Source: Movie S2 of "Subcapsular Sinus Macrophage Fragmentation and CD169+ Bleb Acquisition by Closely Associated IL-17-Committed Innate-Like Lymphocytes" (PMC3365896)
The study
The authors examine subcapsular sinus macrophages, which carry the surface marker CD169 and meet material arriving in lymph, and a group of lymphocytes with high IL-7Rα and CXCR6. They use flow cytometry, stained sections and live imaging.

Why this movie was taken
Sections and cell suspensions cannot show how living cells behave, so explanted lymph nodes from Cxcr6 GFP/+ reporter mice were filmed by two-photon microscopy. Green is GFP reporting CXCR6; red is macrophages labelled by anti-CD169-biotin/streptavidin-PE injected under the skin; cyan is transferred CFP-expressing B cells; blue is collagen. Cells and label were given 20–24 hours before imaging. There is one panel, a 12 µm maximum intensity projection. FO marks the follicle and SCS the subcapsular sinus. The printed clock (hr:min:sec) runs from 00:00:00 to 00:27:30 in the last usable frame. Scale bar 50 µm. No other treatment is stated.

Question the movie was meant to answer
How do the CXCR6-GFP cells move and distribute over time relative to the CD169-labelled macrophages, the follicle and the subcapsular sinus?

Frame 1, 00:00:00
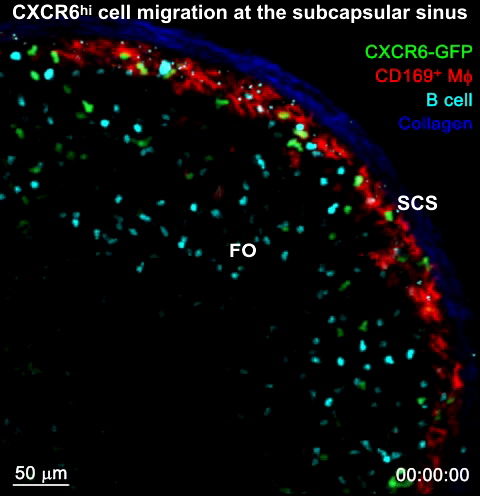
Lymph enters this node beneath its collagen capsule, into the subcapsular sinus, where CD169⁺ macrophages form a border between the incoming fluid and the B cell follicle. In other work, these macrophages capture particles and immune complexes from lymph and display them to B cells on the follicle side, and innate-like lymphocytes patrol the same border. The GFP here reports Cxcr6 gene activity, which marks such lymphocytes but can also mark other activated or innate T cells. The experiment asks whether the GFP⁺ cells stay with the macrophages or travel between sinus and follicle.

At the start, the macrophages form a ragged, nearly continuous band just inside the capsule, with processes extending toward the follicle. Transferred B cells have homed to the follicle in the day since injection, and a few lie against the macrophages. GFP⁺ cells occupy both places: dimmer ones are scattered through the follicle, while several of the brightest sit within or against the band. Some are elongated or lobed, consistent with crawling, though a still image cannot show movement. Where GFP and CD169 label coincide, a lymphocyte may be touching a macrophage or carrying some of its labelled membrane, but the 12 µm projection could also superimpose separate cells.

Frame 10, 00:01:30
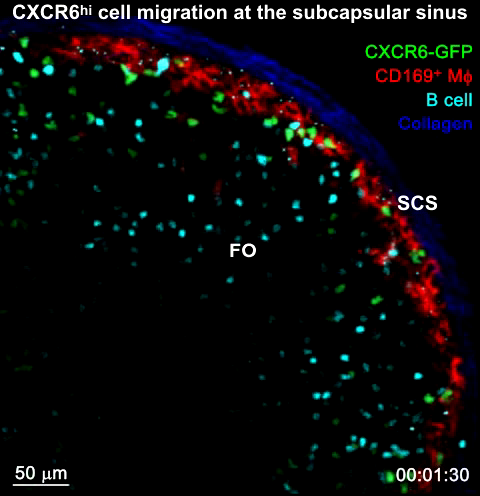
The GFP⁺ lymphocytes are crawling along and just beneath the macrophage layer, while the CD169⁺ macrophages barely move and so act as a fixed scaffold. One GFP⁺ cell at the inner edge of the layer turns and stretches into a dumbbell toward the follicle, then bends again, all within 90 seconds. Such rapid reshaping is typical of amoeboid, actin-driven migration.

A GFP⁺ cell that first overlapped the macrophages, probably the same one throughout, slips several micrometres to the follicle side and loses most of its CD169 overlap. For this cell, that favours contact or superposition over carried membrane. Nearby, more GFP⁺ cells now crowd around two B cells that have hardly shifted, though some may have entered from another depth. Many B cells deeper in the follicle have changed position, so the explanted tissue still supports migration. Whether GFP⁺ cells patrol the border or cross into the sinus remains open.

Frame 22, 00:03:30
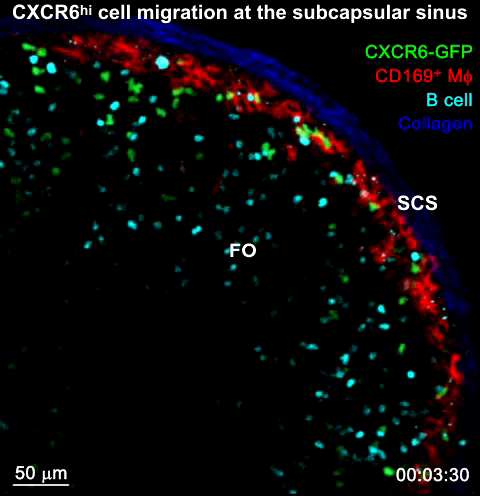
The GFP⁺ lymphocytes are moving both ways between the macrophage layer and the follicle. One cell just beneath the layer crawls inward about 20 µm in two minutes, roughly 10 µm/min, and reaches another GFP⁺ cell beside a follicular B cell. Meanwhile, GFP⁺ cells at the inner edge elsewhere push outward, and at least one now overlaps the CD169⁺ network. The macrophages keep their places, so the lymphocytes' own migration drives this exchange.

Around the border B cells, the once-rounded GFP⁺ cells become lobed and stretched. One thin profile bends along a macrophage for nearly 20 µm, as if squeezing through the network, though it could be two cells end to end. One of these B cells stays nearly in place, so the GFP⁺ cells reshape around a slower neighbour.

Adhesion to macrophages may briefly hold some cells here, but overlap cannot prove contact. No GFP⁺ cell clearly emerges on the sinus side, so entry into lymph remains unshown.

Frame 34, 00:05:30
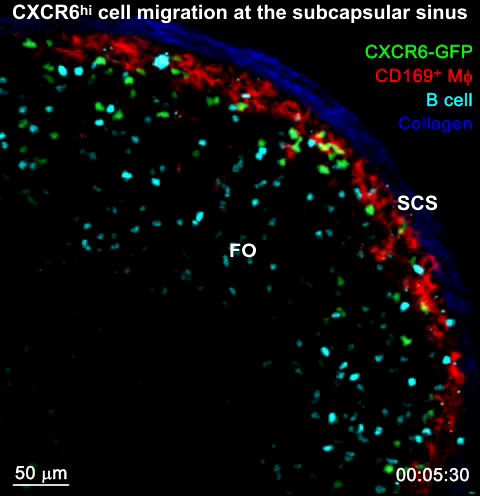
The GFP⁺ cluster at the border is breaking up, so the lymphocytes' stay at the macrophage layer looks temporary. The tight group around the border B cells separates: some GFP⁺ cells still overlap the CD169⁺ network, while one slides off its follicle side by about 10 µm within a minute. The cell about 20 µm into the follicle probably did not come from this group, because a GFP⁺ cell was already beside a B cell there at 04:00. The thin bent profile has given way to several lobed ones, which makes two or more adjoining cells likelier than a single squeezing cell.

Traffic also runs outward. Farther along the border, a GFP⁺ cell appears to crawl from the inner edge into the network, gaining CD169 overlap, while the macrophages hold their places. Brief adhesion followed by release would explain this turnover, though random crawling could too. One GFP⁺–B cell group in the follicle seems to persist while changing shape, but contact is unproven. Entry into the sinus is still not shown.

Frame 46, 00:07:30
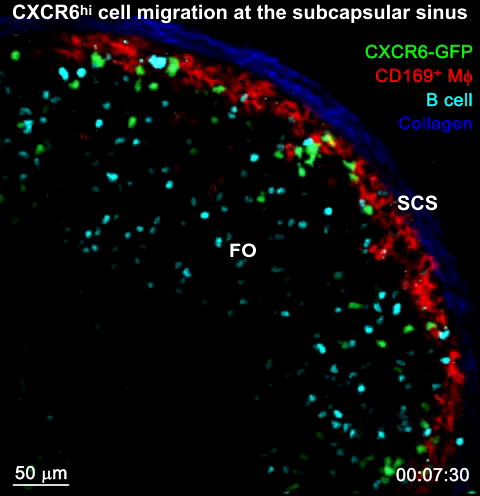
The GFP⁺ lymphocytes regroup at the border, so the break-up I described was not a lasting dispersal but one phase of repeated gathering and spreading. Within two minutes, cells that had spread along the macrophages and into the follicle form a branched mass about 20 µm deep, directly beneath the nearly stationary border B cell. Its arms are probably several crawling lymphocytes pressed together.

A shared attraction, adhesion to this stretch of macrophage layer or chance crowding could each explain this. A GFP⁺ cell now also abuts another slow, bright border B cell, but other pairings dissolve: the follicular GFP⁺–B cell group I thought persistent has separated, leaving its B cell alone. Contact with B cells therefore looks mostly brief.

Meanwhile GFP signal remains in the outer part of the CD169⁺ network, perhaps from one lingering cell, so dwell times may vary. The macrophages stay put, and no exit into the sinus is seen.

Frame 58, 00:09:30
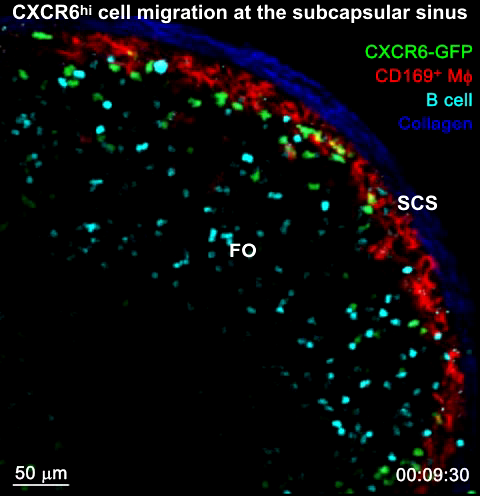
The GFP⁺ lymphocytes spread sideways along the macrophage layer, so their gathering places shift while many stay close to the border. The branched mass breaks apart within about a minute. By 09:30 its probable members are stretched along the CD169⁺ network, some with strong label overlap, while others lie on its follicle side. Overlap also rises at a macrophage patch projecting into the follicle and farther along the layer, suggesting that cells are crawling over or between macrophages, though superposition remains possible.

A formerly sparse stretch of the inner edge now holds a loose row of GFP⁺ cells. Some probably crawled there along the border and others rose from another depth. Macrophages or their stroma may guide this movement.

The border B cell beside the old mass, if the same one, has drifted about 10 µm along the layer, most of it within 30 seconds, so it is slow rather than anchored. The other large border B cell stays put as a GFP⁺ neighbour leaves and another appears on its opposite side, supporting brief encounters. Passage into the sinus is still not evident.

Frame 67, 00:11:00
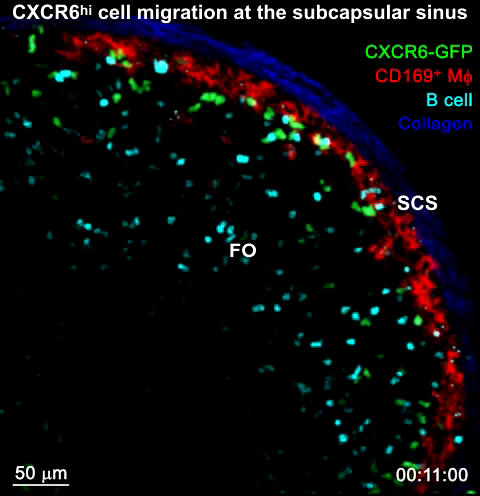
The GFP⁺ lymphocytes gather again beneath the macrophage layer, now intermixed with more B cells, so this border looks like a place of repeated brief meetings. By 10:30 one B cell appears on the follicle side of the group and another over the CD169⁺ network, neither with an obvious path in, so they probably rose from another depth. By 11:00 GFP⁺ cells abut most of the border B cells, but crowding could explain that without recognition.

At the macrophage patch projecting into the follicle, GFP overlap fades while the CD169 label stays put, which supports a lymphocyte passing over or touching it. Farther along the inner edge, separate GFP⁺ cells bunch within 30 seconds, then string out parallel to the layer. Another keeps partial CD169 overlap for about a minute, perhaps held by adhesion.

Deeper in the follicle, a GFP⁺ cell nears a large B cell by 10:00 and is gone by 10:30, another brief encounter. No cell visibly enters the sinus.

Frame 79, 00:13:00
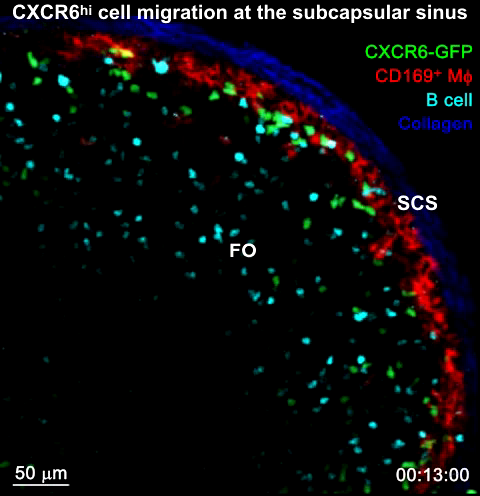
The GFP⁺ lymphocytes converge once more on the border, but about 45 µm farther along the macrophage layer than the branched mass of 07:30 to 08:00, so the border gathers them repeatedly without one fixed site. They remain mostly separate until about 12:00, then pack within a minute into a lobed mass about 25 to 35 µm across, with B cells in and around it. A shifting local cue or adhesion could draw them in, but crowding or cells rising from another depth could also contribute.

Beside this mass, a GFP⁺ cell and a bright B cell seem to stay paired for the full two minutes, shifting together by about 5 µm. My view that B cell contacts are mostly brief therefore needs an exception, though true contact is unproven. The GFP⁺ partner loses its CD169 overlap as a labelled macrophage patch is left behind, which again argues against carried membrane for that cell.

At the far end of the layer, another GFP⁺ cell gains strong CD169 overlap by 12:30 and then lies stretched within the network, probably crawling among macrophages. Sinus entry remains unshown.

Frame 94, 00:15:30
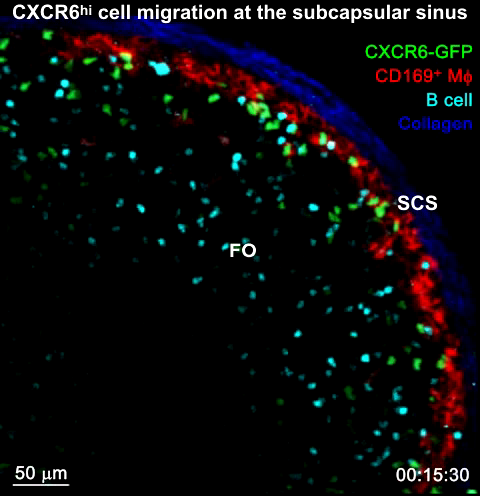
The GFP⁺ lymphocytes leave the gathering site mainly along the macrophage layer, so the group shifts rather than scattering into the follicle. The packed mass lasts until about 14:30. By 15:30 its larger part lies nearly 20 µm farther along the border with new CD169 overlap, while most of the B cells once among it remain behind. That favours a shifting cue, or crawling on macrophages or stroma, over firm adhesion to those B cells.

Elsewhere, GFP⁺ cells stretched at the inner edge crawl about 15 µm outward into the CD169⁺ network. Another moves in by 14:00, then holds nearly still with strong overlap until 15:30. Longer overlap at the far end, and its return at the macrophage patch projecting into the follicle, also suggest that macrophages slow some cells, perhaps by adhesion.

The GFP⁺–B cell pair, probably the same one, stays adjacent but a narrow gap opens by 15:30. No cell clearly enters the sinus.

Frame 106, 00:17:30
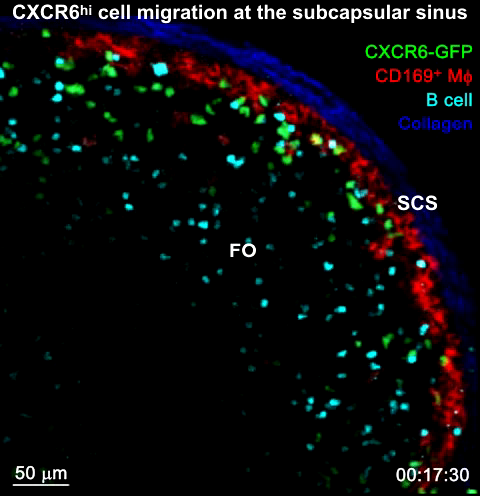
The GFP⁺ lymphocytes redistribute along the border, and one apparent B cell partnership turns over. The GFP⁺–B cell pair I followed, probably the same two cells, parts. The GFP⁺ cell crawls back onto the CD169⁺ patch beside it, overlapping strongly by 17:00, and the gap widens to about 5 µm. Meanwhile, another GFP⁺ cell travels about 15 µm within the network and arrives on the B cell's opposite side. Adhesion to the macrophage could have drawn the first cell away, and the longer pairing now looks temporary too.

The group that had shifted along the layer loosens into separate cells. Other GFP⁺ cells gather around the B cells left behind and ring the projecting macrophage patch, so movement away from this site was not one-way. At another stretch, GFP⁺ cells bunch along the network at 16:00, then by 17:30 lie farther along its follicle side, near B cells. The macrophages hold their places, and sinus entry remains unshown.

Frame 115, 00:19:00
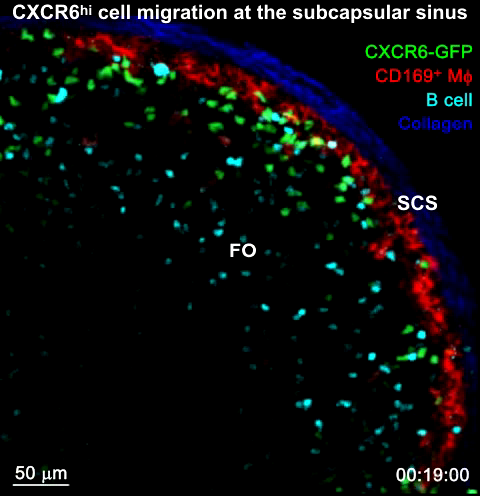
More GFP⁺ lymphocytes come into view across much of the border and outer follicle, so the population beneath the macrophage layer grows rather than simply trading places. GFP⁺ area rises by about a fifth in 90 seconds, also well away from the projecting macrophage patch, without a matching rise in B cells. Some cells crawl in, but others are probably brought into view from another depth. Around the patch, more GFP⁺ cells lie among the B cells by 19:00, and others lie roughly 20–30 µm follicle-ward. Farther along, a compact group loosens into separate cells from 18:00, some facing the follicle.

Contact with the CD169⁺ network also changes quickly. An elongated cell at the inner edge, if the same one, slips about 5 µm outward and gains overlap, while a thin GFP⁺ profile appears within the network by 19:00, consistent with crawling between macrophages.

The bright B cell's newer GFP⁺ neighbour still presses against it at 18:00. By 18:30 the former partner has slid off the CD169⁺ patch, and a GFP⁺ profile, probably the newer neighbour, bridges that patch and the B cell. By 19:00 it overlaps the patch strongly and the gap is open. One lymphocyte thus seems to pass from B cell to macrophage, though identity is uncertain. Sinus entry is still not evident.

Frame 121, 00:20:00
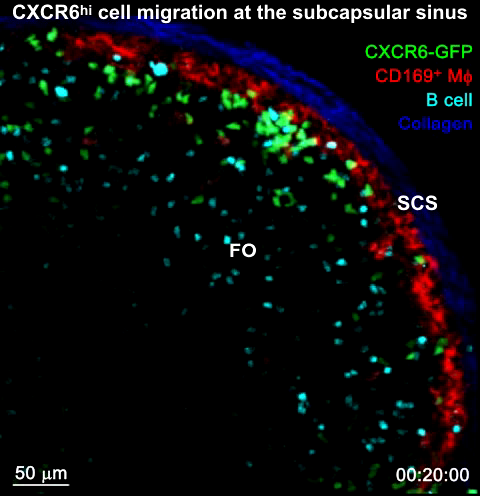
The GFP⁺ lymphocytes draw together into the largest border gathering so far, partly reversing the inward spread I described. They remain in several lobed groups at 19:30, then by 20:00 form a mass roughly 40 µm across that surrounds two nearly stationary border B cells and laps over part of the projecting macrophage patch, which still shows at its edge. A local cue from this macrophage-rich niche could draw them in, and mutual adhesion could tighten the group. Cells rising from another depth may add to it.

The GFP⁺ cell last seen on the CD169⁺ patch beside the bright B cell, probably the one that had just left that B cell, slips toward the mass. By 20:00 a long GFP⁺ profile, perhaps two cells, touches the CD169⁺ patch only at its tip, and the gap to the B cell widens to about 10 µm. The label left behind again favours passage over a macrophage.

Smaller groups form elsewhere beneath the layer, and deeper GFP⁺ cells outline a ring, perhaps around an unlabelled cell. Sinus entry remains unshown.

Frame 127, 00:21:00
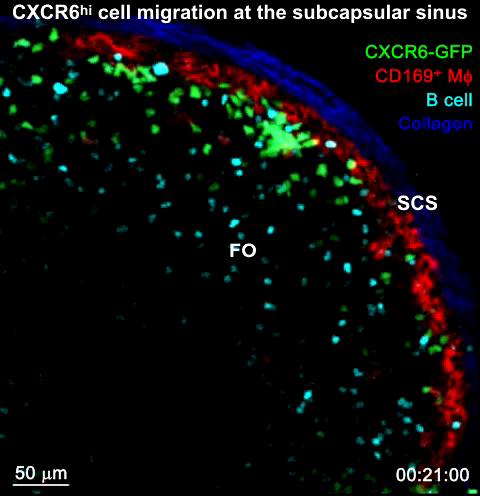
The GFP⁺ lymphocytes compact into their tightest border cluster yet, so this gathering is still consolidating rather than dispersing. The separate lobes close up by 20:30, and by 21:00 they form a star-shaped mass whose dense core hides cell boundaries. The body is still about 40 µm across, so cells are packing together or stacking in depth more than it is widening. A local attractant or mutual adhesion could do this.

GFP clears from the macrophage network at the cluster's outer edge, where CD169 label reappears, while the core covers more of the projecting macrophage patch. Two border B cells stay nearly in place, but a third ends about 8 µm farther from the core, so B cells are not obviously being gathered in.

The cluster does not drain its surroundings: GFP⁺ area outside it also rises by about a sixth in this minute, as the neighbouring group loosens into separate cells and another bunches farther along the layer. New cells are therefore entering view more widely, by migration or from another depth. The deeper ring opens into an arc by 20:30 and then breaks up, which weakens my suggestion that it encircled a cell. Sinus entry remains unshown.

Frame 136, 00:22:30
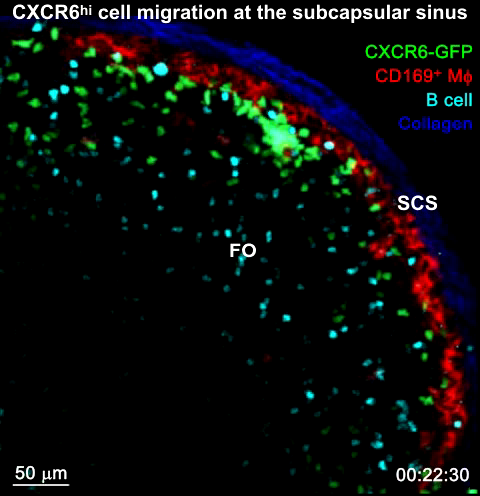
The GFP⁺ lymphocytes hold their border cluster together while its edges exchange cells, so this is a dynamic gathering rather than a fixed clump. The core stays dense for the full 90 seconds, but its follicle-side arm disappears. A string of GFP⁺ cells reaches nearly 30 µm into the follicle at 22:00 and largely breaks up by 22:30, leaving separate cells around the projecting macrophage patch. That patch reappears with GFP signal curving around it, consistent with lymphocytes surrounding or crawling over a stationary macrophage.

The loosened neighbouring group now forms a nearly continuous chain about 50 µm long beneath the network, joining the cluster. A shared cue, stromal guidance or mutual adhesion could link them. Beyond the cluster's other side, one GFP⁺ cell holds within about 2 µm on the CD169⁺ network throughout, so some lymphocytes lodge at macrophages for minutes, perhaps by adhesion, while their neighbours keep crawling.

The core's paler centre could mean a B cell within it, but stacked GFP⁺ cells or spectral overlap could look alike. A GFP⁺ tip leaves its CD169⁺ patch behind by 21:30. Sinus entry remains unshown.

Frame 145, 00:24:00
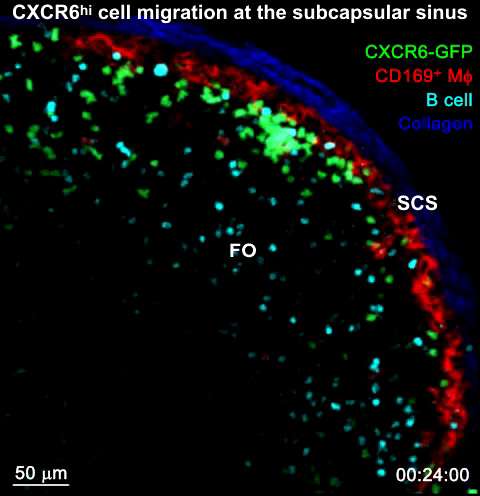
The GFP⁺ lymphocytes keep their border cluster together while its links along the macrophage layer are remade, so the gathering outlasts individual neighbours. The core stays dense, and with its arms the mass measures roughly 60 by 45 µm. By 24:00 its cells cover most of the projecting macrophage patch, part of which still showed at 23:30. Because this CD169 label has repeatedly disappeared and returned in place, lymphocytes crawling over or around a fixed macrophage explain it better than loss of the label.

The chain proves short-lived: it thickens near the core at 23:00, then opens by 23:30 as its farther cells regroup beside another border B cell. On the cluster's opposite side, more GFP⁺ cells line the inner edge, and one gains CD169 overlap at its tip. Much farther along the capsule, where GFP⁺ cells are few, one crawls about 12 µm outward in a minute and overlaps the network by 24:00. A local attractant or mutual adhesion could hold the core while its margins turn over, though arrivals from another depth may contribute.

Two border B cells barely move, and a third shifts about 6 µm. Sinus entry remains unshown.

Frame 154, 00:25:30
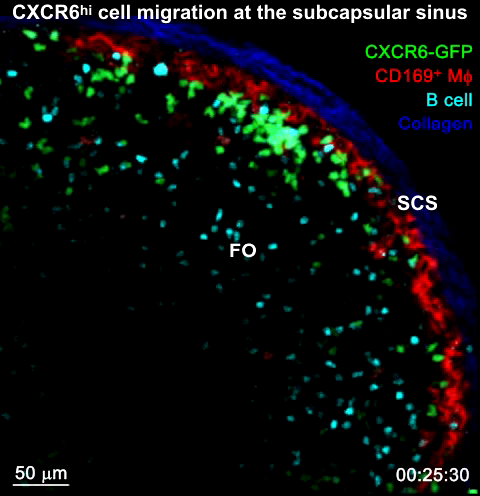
The GFP⁺ lymphocytes keep exchanging between cluster, macrophages and follicle, and one appears to cross a macrophage to meet a B cell. At 24:00 a cell at the cluster's edge only tips onto the CD169⁺ patch. By 24:30 a rounded cell, probably the same one, overlaps it strongly, and by 25:30 a GFP⁺ cell abuts the bright, nearly still B cell beyond. That is about 15 µm in 90 seconds, and the patch stays behind without GFP overlap, so crawling across a fixed macrophage fits better than carrying its membrane away.

The core persists but its margin loosens into lobes, and a strip of the projecting macrophage patch shows between them. Neighbouring cells advance along the layer, nearly rejoin the cluster by 25:00, then bunch just short of it. Others gather about 35 µm follicle-ward of the core, having left it or risen from another depth. A shared cue could hold the core while weak adhesion permits this turnover.

Not every macrophage encounter is so brief. The GFP⁺ cell that crawled into the network farther along the capsule now holds within about 2 µm, keeping its CD169 overlap, as if it had lodged there. Sinus entry remains unshown.

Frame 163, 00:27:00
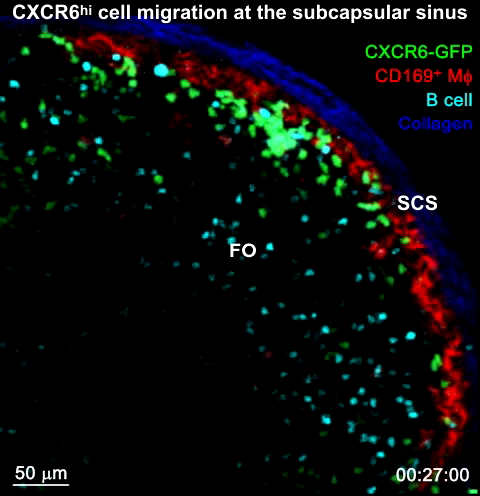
The GFP⁺ lymphocytes tighten their border cluster again, then extend it along the macrophage layer, so cells keep joining and leaving while the gathering persists. By 26:00 the loose lobes draw into a rounder mass that covers the strip of projecting macrophage patch exposed before. By 27:00 the dense core remains, but one arm reaches outward to touch the CD169⁺ network at its tip and another extends around a now distinct B cell. Mutual adhesion or a local attractant could hold the core while its edge cells keep crawling.

Beyond that arm, more GFP⁺ cells crowd the bright, nearly still B cell, and by 27:00 some overlap the nearby CD169⁺ patch again, so crossing this fixed macrophage does not look one-way. Farther along, a bunch loosens by 26:00, and stretched cells then appear roughly 25 µm along the inner edge, probably having crawled there, though some may have risen from another depth. The follicle-ward group also scatters. Sinus entry remains unshown.

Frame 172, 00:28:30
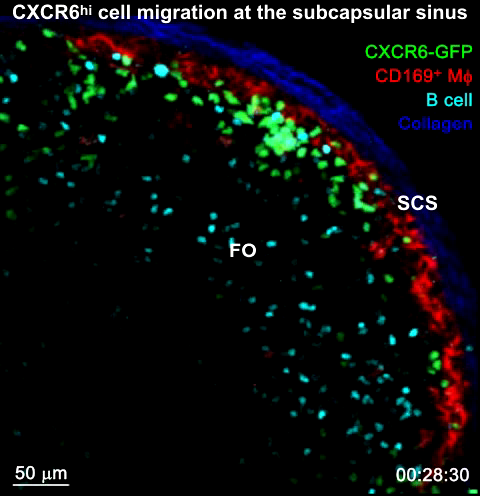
The GFP⁺ lymphocytes shed the arms of their border cluster but keep its core, so the gathering again outlasts its edge contacts. By 28:30 a rounder mass about 30 µm across stays in place. The arm that touched the CD169⁺ network is gone, leaving separate cells near its former tip. A local attractant or mutual adhesion could hold the core, although stacking in depth hides its cell boundaries. One border B cell, if the same one, shifts about 10 µm along the layer, so these B cells probably do not anchor the cluster.

Beside the core, GFP⁺ cells move around and over a macrophage process from 27:30. Those crowding the bright, nearly still B cell leave by 28:30, again exposing its CD169⁺ patch, which supports brief passage over fixed macrophages. In contrast, the GFP⁺ cell that entered the network farther along the capsule still overlaps CD169 at the same spot, more than four minutes after arriving, so dwell times differ widely. Nearer the cluster, GFP⁺ cells are strung out at 28:00, then form a hooked chain by 28:30. The cells repeatedly travel between macrophages and outer follicle, but sinus entry remains unshown.

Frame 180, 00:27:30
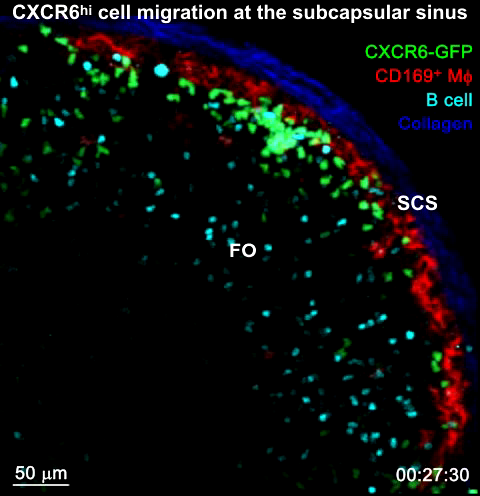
The GFP⁺ lymphocytes keep their border core of about 30 µm through 29:30 while groups along the macrophage layer form and loosen within a minute, so only this site holds a lasting gathering late in the movie. The hooked chain pulls into a compact bunch by 29:00, then loosens into a lobed string by 29:30, as expected if weak adhesion or crowding competes with constant crawling. Beside the large, nearly still border B cell, a GFP⁺ profile gains CD169 overlap by 29:30, consistent with crawling onto a macrophage.

The GFP⁺ cell lodged in the network farther along the capsule remains until 29:00, about five minutes in one place, and is gone at 29:30. Another holds within about 1 µm in the network from 28:00 to 29:30. Adhesion to macrophages could retain such cells before release.

The printed clock then returns to 27:30, and this last frame repeats that earlier moment exactly, so the reappearing arms and the GFP⁺ cells over the CD169⁺ patch are not regrowth or a return.

Overall, most lymphocytes shuttle between fixed macrophages and outer follicle while a few pause at macrophages for minutes; a local cue or mutual adhesion could sustain the core, but sinus entry remains unshown.

